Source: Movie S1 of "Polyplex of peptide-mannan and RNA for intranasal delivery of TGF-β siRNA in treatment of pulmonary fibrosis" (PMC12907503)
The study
The authors make nanoparticles from siRNA and a peptide-mannan conjugate (arginine- and histidine-containing peptide on a mannan backbone), intended to deliver TGF-β siRNA to lung macrophages, and test them in cultured cells and in mice.

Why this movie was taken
To follow the siRNA in living cells. RAW264.7 mouse macrophages had their membrane proteins labelled with Alexa Fluor 488 NHS ester (green), then were incubated for 30 min with R3H8C-mannan nanoparticles (M8NPs, 50 nM) carrying Cy5-labelled siRNA (red). Imaging was done with the Cy5-siRNA still present in the medium. The single panel is a green/red composite, taken on a TIRF microscope in HILO mode (an inclined, thin light sheet; 100x objective), one frame every 30 s for 1 h at room temperature, played at 5 frames per second. No clock is printed. Scale bar 5 µm.

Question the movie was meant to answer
Where is the siRNA signal relative to the labelled membrane in these cells, and does that relationship change over time?

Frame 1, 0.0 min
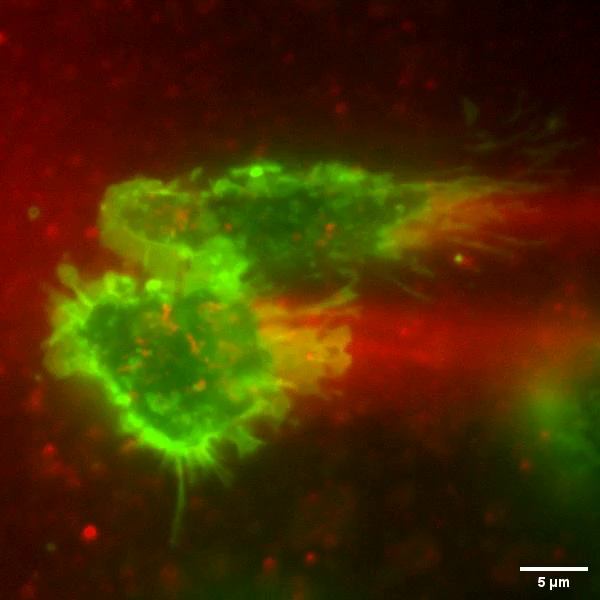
RAW264.7 macrophages constantly ruffle, sample fluid and internalise membrane, and the nanoparticles exploit this. Arginines in the peptide hold the siRNA and favour binding to the anionic cell surface, mannan can engage mannose-binding lectin receptors, and histidines are generally expected to protonate in acidifying endosomes and help cargo escape. The NHS ester tags surface proteins covalently, so endocytosed membrane can carry the label inward. Cy5 reports where the dye-tagged siRNA is, not whether it is intact or silencing TGF-β. The experiment asks whether siRNA stays with labelled membrane or separates from it.

After 30 min of exposure, two touching cells are adherent and spread: labelled protein is concentrated in the ruffled margins, with thin filopodia or retraction fibres and flat lamellae beyond them. Both already carry siRNA. In the rounder cell it forms puncta and short, micrometre-scale elongated clusters, mostly inside the bright rim, over the weakly labelled interior; the elongated cell has fewer. This suggests uptake into endosomes, some probably clustered or tubular, though a single optical section cannot exclude particles on the basal or upper surface. Particles also remain outside the cells, so supply continues. The diffuse Cy5 over the lamellae continues into the medium, so it is not evidence of cytosolic release.

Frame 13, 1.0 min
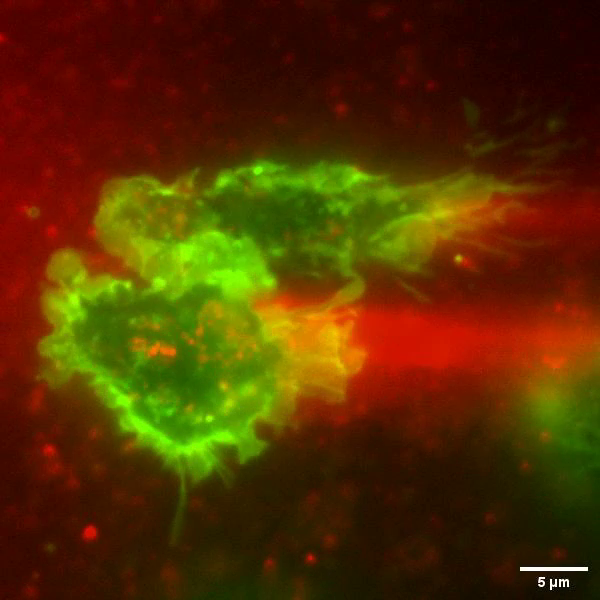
The rounder macrophage is rapidly redistributing its siRNA-bearing compartments. Elongated Cy5 clusters in the upper and central interior give way within 30 s to other short chains, and by 1 min the strongest signal is a compact group left of centre. Particles outside stay in place, so this is not stage drift. Shifts of micrometres per 30 s fit motor-driven endosome traffic on microtubules, with compartments also entering and leaving the section. This strengthens the case for uptake, though the frames are too sparse to track individual carriers or show fusion.

That group carries little labelled protein above its surroundings. Near the lower margin, labelled puncta have become more conspicuous, and a few coincide with Cy5, so siRNA probably occupies endosomes with varying amounts of surface-derived protein; separation from label does not establish escape.

Meanwhile ruffles broaden at the cell–cell contact and upper-left margin, probably through actin-driven protrusion. Cy5 over the right lamella brightens with the adjacent medium, probably from uneven illumination rather than uptake.

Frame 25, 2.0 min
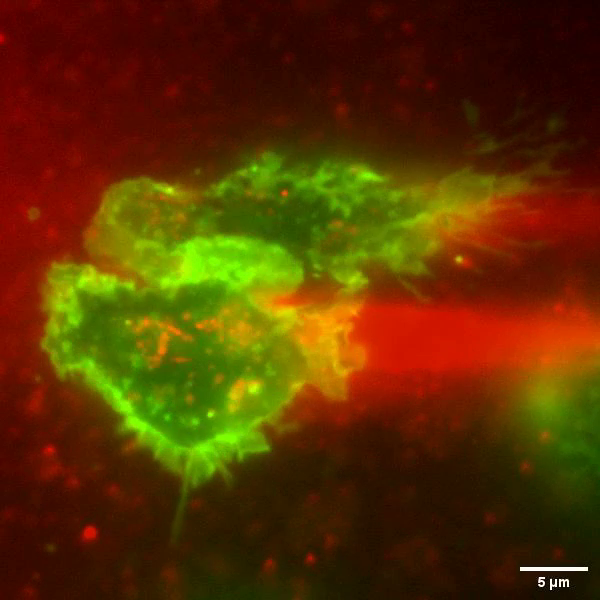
The rounder macrophage keeps remodelling its siRNA-bearing compartments: the compact Cy5 group left of centre persists at 1.5 min, then opens by 2 min into branched, micrometre-long chains. Dispersal of clustered endosomes or stretching into tubules by microtubule motors would fit, though the optical section cannot separate a tubule from a row of vesicles. An arc of Cy5 puncta around a rounded area nearer the right side, clearest at 1.5 min, also loosens into a patch; it may have bordered a large vacuole.

Near the lower right margin, labelled protein and Cy5 now overlap in a larger elongated structure beside a strongly labelled spot, with Cy5 only partly matching the label. This supports mixed endosomal populations, perhaps sorting or clustering, but not escape. The elongated cell gains one distinct Cy5 punctum in its interior, by arrival from another plane or local transport.

The ruffle at the contact advances rightward as a smooth lobe, while the round upper-left protrusion merges into the margin.

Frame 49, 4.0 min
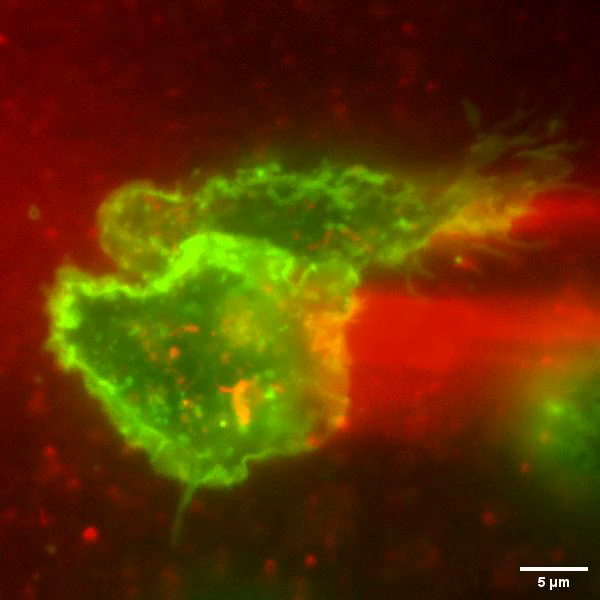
The rounder macrophage is concentrating siRNA in one large compartment near its lower right while its other siRNA-bearing clusters thin out. The left-hand chains regroup by 2.7 min, then scatter into small puncta, and the patch nearer the right side fades to haze, by transport or by leaving the section. The lower-right structure instead becomes a curved, C-shaped body by 3.0 min, a rod about 3 µm long by 3.7 min, and gains a thin Cy5-rich side arm by 4.0 min. Cy5 and labelled protein overlap along the rod, but the arm carries little label. Endosomes probably cluster, fuse or tubulate here; nothing shows siRNA reaching the cytosol.

The same cell spreads, probably by actin-driven protrusion: its spiky lower margin smooths, and a lamella fills the notch beside the right-hand lamella. Cy5 puncta appear at this new edge, perhaps particles being captured. A ring on the right lamella, seen from 3.0 to 3.7 min, has gone by 4.0 min; it could be a transient ruffle or macropinocytic cup, but no internalised vesicle can be traced from it.

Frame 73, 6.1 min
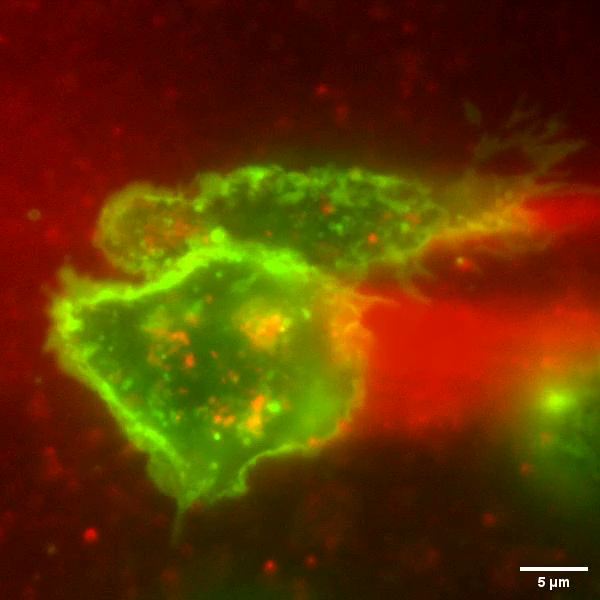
The rounder macrophage is shifting its visible siRNA load from one dominant compartment to several. The lower-right rod broadens at 4.7 min, becomes knobbly with a Cy5-rich side arm, then narrows at its waist by 6.1 min but stays continuous. A compact Cy5 blob beside it instead breaks into several puncta within 30 s, suggesting loosening of clustered endosomes or fission. Next to the rod, a round, strongly labelled compartment stays nearly free of Cy5, so internalised surface protein and siRNA need not share a carrier.

The hazy patch nearer the right side sharpens into a cluster about 3 µm across, rich in Cy5 and label. Its return at the same site favours earlier movement out of focus over dispersal. The left-hand chains form a branched network, then contract into clumps, indicating continued transport without a diffuse cytosolic rise.

The contact ruffle loses its rightward lobe and thins, while the right margin advances. More Cy5 puncta become visible in the elongated cell, especially its left lobe, through uptake or movement into the section.

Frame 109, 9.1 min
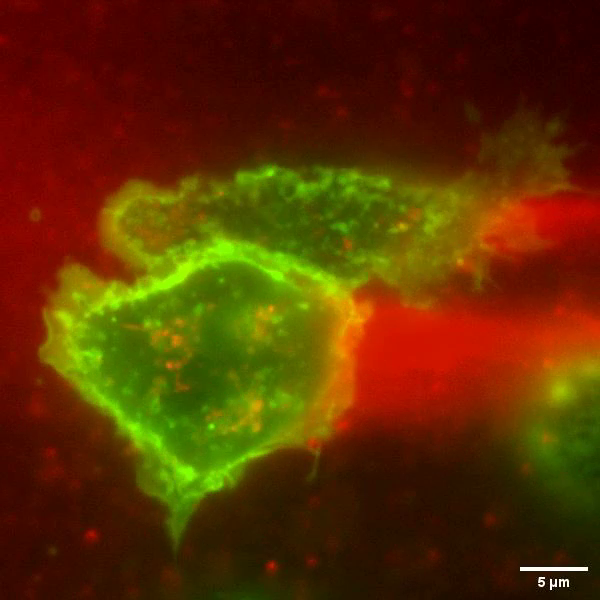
The rounder macrophage is breaking up its compact siRNA-bearing clusters into finer chains and thin extensions. The lower-right rod tilts and thins, then by 7.6 min branches, and a straight Cy5 extension nearly 3 µm long rises from the cluster and is gone 30 s later. Another projects from the left-hand network at 9.1 min. Such brief, straight forms probably reflect endosomal tubules or carriers drawn along microtubules. The right-hand patch shrinks to a few puncta, by dispersal, movement out of the section or bleaching. Cy5 stays structured and only partly matches the labelled protein, so nothing here shows escape.

The cell is also reshaping: its upper-left lamella broadens, its lower end tapers, and its lower right margin withdraws after a brief flap at 7.6 min, leaving a thin retraction fibre. Two Cy5 puncta at that edge stay put while the margin moves, so the particles I suggested were being captured are probably stuck to the substrate. The elongated cell spreads a broad lamella at its right end.

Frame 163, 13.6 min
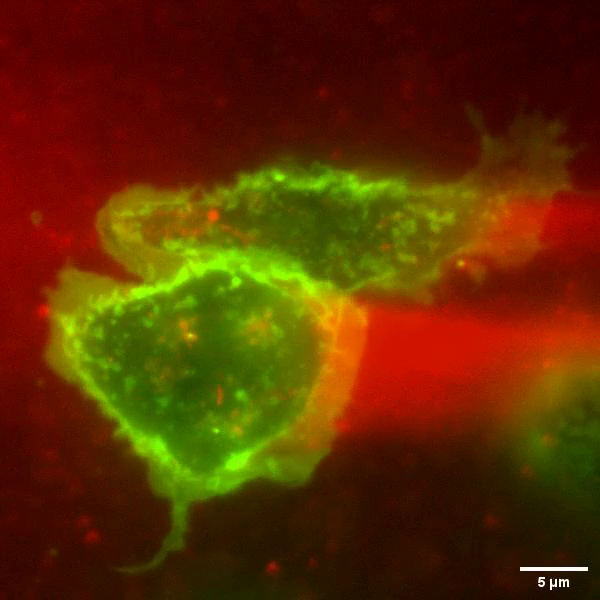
The rounder macrophage holds its siRNA in carriers with clearly different amounts of labelled protein. In the left-hand network, a spot rich in both Cy5 and label appears by 11.3 min and persists, while the chains around it thin. By 11.6 min a short, nearly label-free Cy5 rod lies beside the shrinking lower-right cluster, then turns and thins over the next 2 min, as an endosomal tubule or elongated carrier might. Particles stuck outside lose roughly 40% of their Cy5 brightness during this interval, so bleaching probably contributes to the fading clusters; movement out of the section is also possible. Cy5 still shows no diffuse rise suggesting release.

The elongated cell gains a bright, label-poor Cy5 body near its left lobe by 12.1 min, either an incoming endosome or a surface-bound aggregate, beside newly linear Cy5 chains.

The rounder cell refills its lower-right margin with a lamella, covering the retraction fibre. Its lower tip grows a curved process past its earlier end, so this is active protrusion rather than retraction alone.

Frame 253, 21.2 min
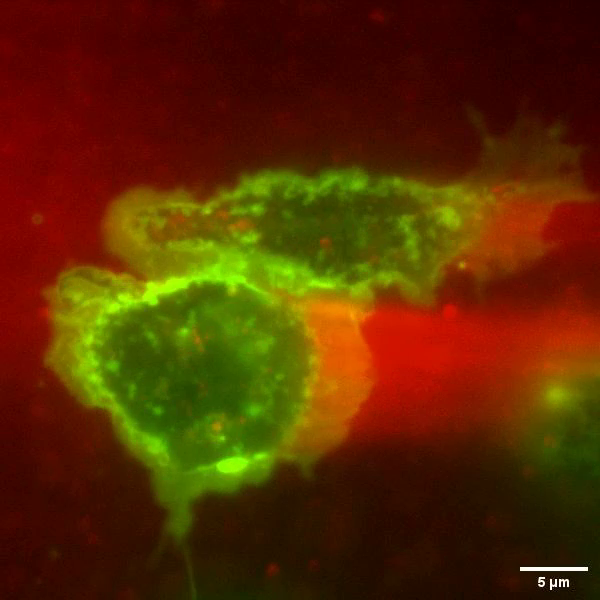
The rounder macrophage keeps moving its siRNA in discrete carriers. The label-poor Cy5 rod bends at 14.9 min, straightens and swings to lie crosswise by 17.4 min, then gives way to small puncta by 18.7 min. This flexing fits an endosomal tubule that fragments or leaves the section. By 21.2 min a compact cluster of Cy5 and label sits lower down. In the left-hand network, the spot rich in both holds together to 18.2 min; then the strongest Cy5 lies almost 1 µm from the label, rejoins it at 19.7 min and is apart again at 21.2 min. Repeated contact between neighbouring endosomes fits this better than one-way sorting. No diffuse rise suggests release.

Particles stuck outside keep dimming, so bleaching probably contributes to the fainter Cy5. A new particle lands beside the elongated cell by 18.7 min, confirming continued supply.

By 14.1 min labelled membrane at the lower rim thickens into a dense, Cy5-poor body about 2 µm long, among folds of the new lamella and several micrometres from the round, label-rich compartment inside; it is probably gathered surface membrane. The thick body of the cell narrows as its right lamella widens, while the lower process withdraws, later showing a thin fibre. The upper-left lamella folds into curved ruffles, possible macropinocytic cups, though none visibly closes with Cy5 inside.

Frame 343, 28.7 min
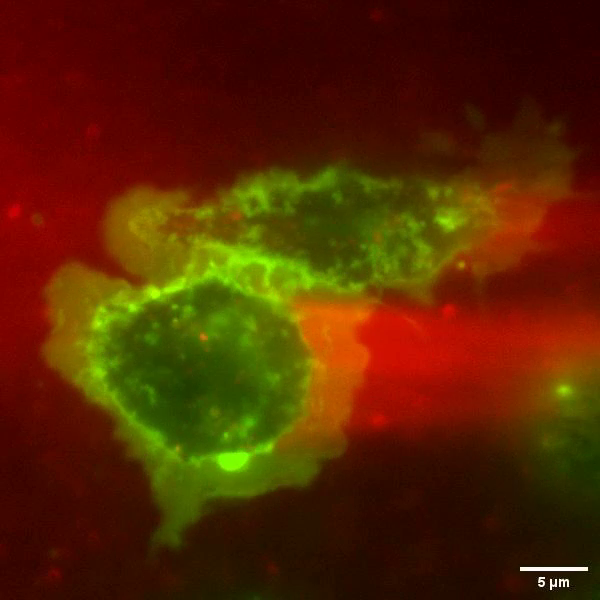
The rounder macrophage keeps its visible siRNA in discrete, moving carriers, but shows fewer of them. Its left-hand chain and lower cluster fade to scattered puncta by 23.7 min; Cy5 and label regroup low in the cell at 26.2 min, form a rosette about 2 µm across at 27.5 min, then loosen again. Endosomes probably cluster there without lasting fusion. A compact, label-poor Cy5 spot is distinct above centre by 28.7 min. Cy5 also thins in the elongated cell's left lobe, with no diffuse rise suggesting release. Fresh bright particles land outside, so supply continues; bleaching and focus could contribute to the fading.

The rounder cell's upper-left ruffles flatten into a smooth lamella, while its lower margin fans out from the process toward the right, probably through actin-driven spreading. Looped, labelled folds develop at the cell contact. The dense, Cy5-poor body at the lower rim keeps its size and place, and bulges outward over the lamella as the folds around it smooth, which favours a surface fold or attached blob. Round, label-rich compartments that also carry little Cy5 remain inside the cell.

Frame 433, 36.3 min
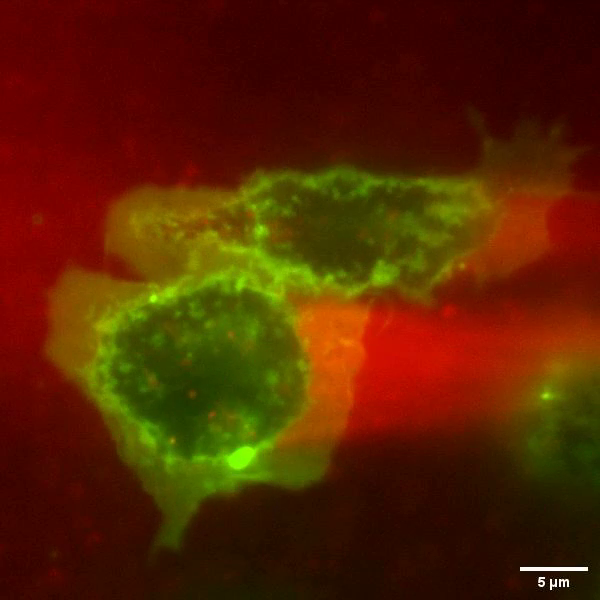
The rounder macrophage keeps regrouping most of its siRNA carriers while a few persist as single spots. The label-poor spot above centre stretches into a short row by 30.0 min, is compact again at 30.8 min and fades after 32.8 min. Cy5 low in the cell condenses into a bright focus at 31.3 min, becomes a short chain at 32.5 min, then loosens into separate puncta by 36.3 min. This fits repeated endosome clustering and transport, although movement through the section could contribute. One small punctum stays just inside the lower-left rim throughout, and a label-poor spot holds near the centre from 34.8 min. A faint, curved Cy5 line about 3 µm long crosses the left interior from 34.8 to 35.8 min, then gives way to a compact patch, as a contracting tubule or a row of vesicles gathering would. Nothing shows a diffuse rise suggesting release.

The looped folds at the cell contact flatten into a band by 32.5 min, then thin and break up, more like ruffles collapsing than stable junctions forming. The elongated cell pulls its thick body away from its flat left lobe, where Cy5 chains remain, and gathers labelled membrane at its lower margin. The rounder cell's lower right edge folds transiently. The Cy5-poor body tilts and shifts slightly along the rim, favouring attachment to the surface or cortex.

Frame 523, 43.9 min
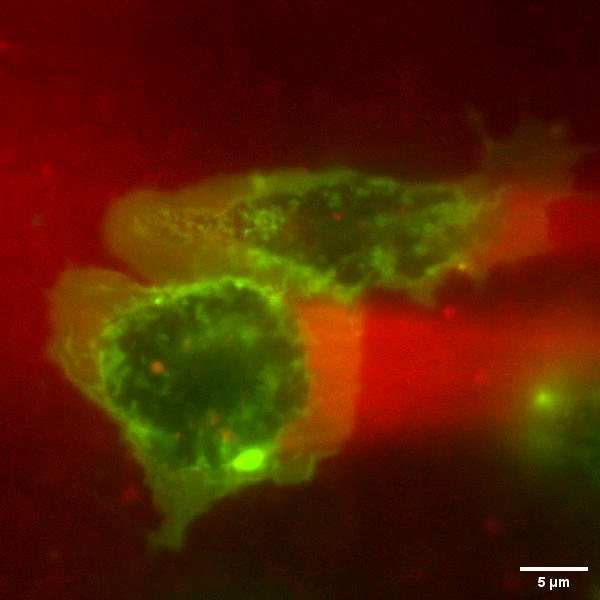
The rounder macrophage now holds siRNA in one bright, persistent compartment while still reshaping others. A rounded Cy5 body roughly 1 µm across brightens in its left interior by 37.6 min, less than 2 µm from a small spot at 36.8 min, and drifts only about 1.5 µm by 43.9 min. It nearly vanishes at 42.9 min and recovers 30 s later, as a compartment moving in and out of the section would. Its modest overlap with label suggests a late or clustered endosome, though identity needs a marker. Low in the cell, Cy5 puncta become thin, branched lines at 38.8 min, return to puncta, then branch again by 41.3 min, consistent with repeated tubulation or alignment of carriers. No diffuse rise suggests release.

The elongated cell gathers labelled, vesicle-like rings beside its left lobe from 38.8 min; they carry little Cy5 and could be macropinosomes or folded surface membrane. Its upper margin spreads into a lamella. The rounder cell's lower right edge retracts and folds, its upper-left lamella ruffles again, and its lower process trails a thin, curved fibre for a few minutes. A Cy5 particle over its right lamella at 37.6 min is gone by 38.8 min, without traceable uptake.

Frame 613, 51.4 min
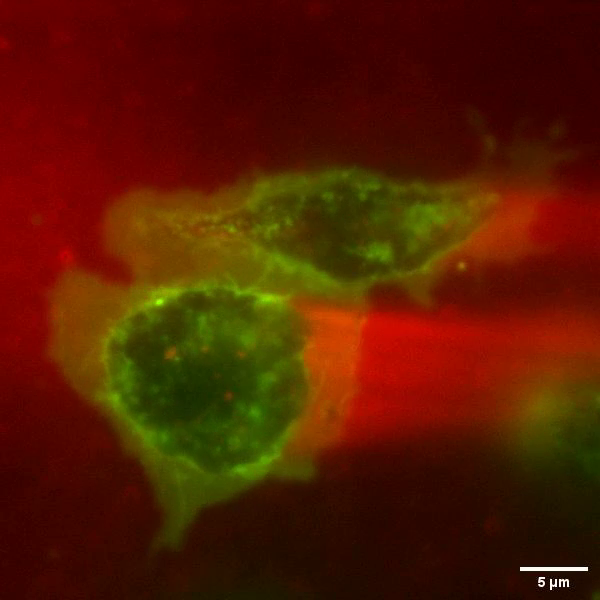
The rounder macrophage keeps one siRNA compartment while its other carriers move away from the low cluster. The left-hand Cy5 body dims briefly at 49.4 min and returns; by 51.4 min it is slightly irregular and about 1.5 µm inward and upward of its 43.9 min position. A labelled punctum that lay nearly 2 µm away at 46.4 min now sits against it. Docking or shared transport with another endosome would fit, but fusion is not resolved. The low Cy5 cluster disperses, re-forms briefly at 48.9 min and goes, as separate label-poor puncta appear near the centre and upper right, by transport or entry into the section. No diffuse rise suggests release.

The bright body at the lower rim shrinks by 47.6 min and is gone by 48.4 min, leaving a smooth rim. A focus brighter in Cy5 shows within it until about 46 min, though its very strong label could bleed through. It may have detached, collapsed or left focus.

The upper-left lamella flattens its ruffles, and a bright Cy5 particle at its edge at 48.9 min disappears without traceable uptake. The elongated cell loses most ring-like structures beside its left lobe, where fine Cy5 chains remain, and its body tapers as its right-end lamella withdraws slightly.

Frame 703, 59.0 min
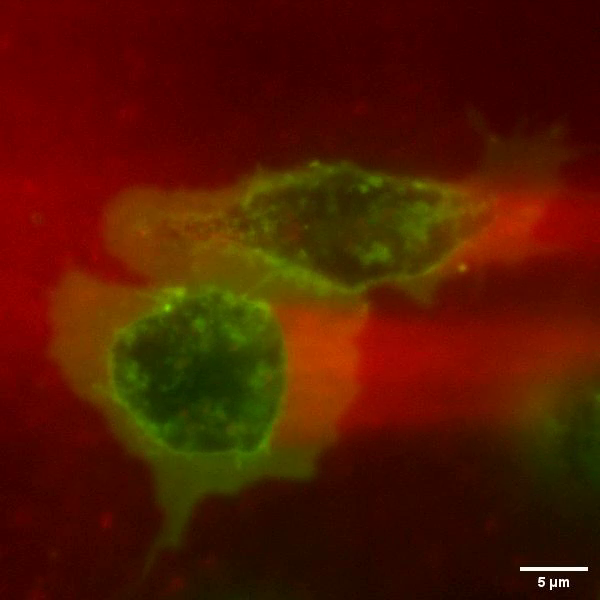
The rounder macrophage draws its thick body inward while keeping its lamella spread. The body's right margin withdraws by about 2 µm and its lower margin by more than 1 µm, but the outer right edge stays near its earlier position and its folds smooth by 53.9 min. Cortical contraction or redistribution of cell volume is probable, rather than whole-cell retraction. The lower process again trails a thin fibre.

The left-hand Cy5 body remains recognisable through 57.7 min, about 20 minutes after it brightened. By 58.5 min only a trace remains at that site, and the other label-poor puncta have thinned to faint spots. Dispersal, movement out of the section or bleaching could each explain this; no diffuse rise suggests release.

Labelled puncta and short curved structures remain, most without evident Cy5. Across the hour, siRNA overlapped variably with labelled protein, without a lasting shift toward association or separation. The elongated cell's Cy5 chains also fade.

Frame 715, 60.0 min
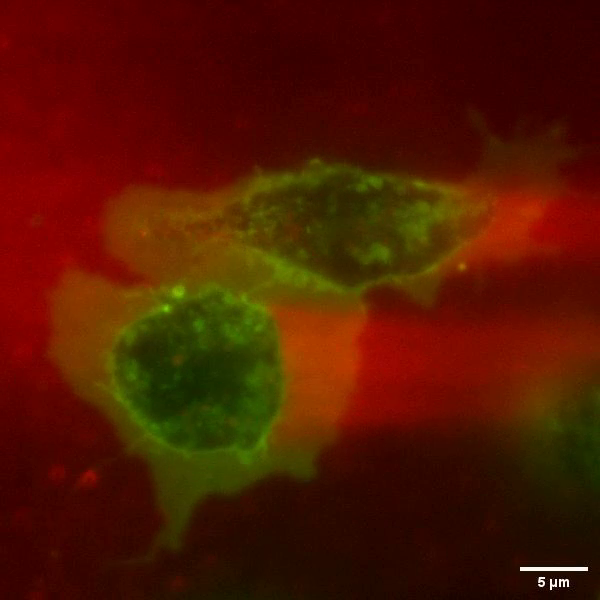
The rounder macrophage still carries siRNA in discrete compartments at the end of the hour: by 59.5 min a label-poor Cy5 spot sharpens in the left-central interior, where only a faint trace remained, and persists to 60.0 min. It lies within about 0.3 µm of where the long-lived body was last clear, so it is probably that body returning. Movement through the optical section would explain such a fade and recovery, since bleached dye would not return. A short row of puncta low in the cell also becomes clearer, then loosens. Cy5 shows no diffuse rise suggesting release, and its partial overlap with labelled protein continues.

The cell surface remains active. Labelled membrane at the upper-left rim gathers into a rounded fold or bleb, and the thin fibre at the lower process swings sideways. Another faint fibre, probably a filopodium, extends from the lower-left margin toward a newly arrived Cy5 particle by 60.0 min, but neither contact nor capture is resolved.

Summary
RAW264.7 macrophages continually internalise surface membrane and fluid, and nanoparticles can enter with them. Mannan-receptor binding and histidine-assisted escape are plausible but untested here. When imaging starts, after 30 min of exposure, both cells already carry siRNA as puncta and short chains, probably in endosomes. The rounder cell rearranges these within 30 s to minutes. It builds a rod about 3 µm long by 3.7 min, which narrows, tilts and branches by 7.6 min. A label-poor Cy5 rod appears at 11.6 min and flexes and swings until 17.4 min. A rounded Cy5 body about 1 µm across persists from 37.6 to 57.7 min, fades, and probably reappears at the same place at 59.5–60.0 min. Motor-driven transport with clustering or tubulation probably explains these changes. Visible siRNA structures become fewer and fainter although particles keep arriving outside. Particles stuck outside lose about four-fifths of their Cy5 contrast by 21 min, so bleaching alone could explain this fading. Meanwhile ruffled margins give way to broad, smooth lamellae. A dense, Cy5-poor body of labelled membrane sits at the lower rim from 14.1 to 48 min, and by 59.0 min the thick body of the cell has drawn inward by about 2 µm on its right.

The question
The movie answers this partly. Most cell-associated siRNA lies inside the labelled rim in discrete structures. Some overlaps labelled protein, as in the rod at 4.0 min and the low cluster at 21.2 min; some is label-poor, as in the rod's side arm at 4.0 min and the left-interior spot at 60.0 min. The body at 43.9 min overlaps modestly. The relationship changes carrier by carrier, and even reverses in one pair between 18 and 21 min, without a lasting trend toward association or separation. The diffuse interior Cy5 signal falls rather than rises, but uneven background, bleaching and a single optical section could hide a small release; with lipid nanoparticles, only a small fraction of RNA leaves even damaged endosomes (PMC12217163). Lack of label does not establish escape, because endosomes may contain little labelled surface protein.

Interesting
1. Cy5 repeatedly forms thin, label-poor extensions (4.0, 7.6, 9.1 min) and a flexing rod. This could mean that siRNA enters endosomal tubules and separates from surface protein. In RAW264 macrophages, unclosed macropinocytic cups can also become Rab10-positive tubules that lack Rab5, Rab7 and SNX1 (PMC8203412). Confidence: moderate for elongated carriers, low for sorting. Test: fast volumetric imaging with Rab5, Rab7, SNX1 and Rab10 markers, with and without nocodazole.

2. The cells shift from ruffling toward a compact body over a smooth lamella. Reduced Rac-driven ruffling or greater cortical contraction could limit further uptake; room temperature, illumination or nanoparticles might cause it. Confidence: high for the shape change, low for its cause. Test: unexposed and low-light controls at 37 °C, with actin and myosin reporters and fluid-phase dextran.

3. Intracellular Cy5 contrast fades more slowly than that of particles stuck outside: by 21 min it has roughly halved, while theirs is down by about four-fifths. Carriers moving in from outside the lit section, or new uptake, could replace bleached ones. Confidence: high that both fade, low for replacement, because illumination is uneven. Test: bleach-matched fixed cells over time, photobleach then image recovery with and without Cy5 in the medium, and quantify intact siRNA.

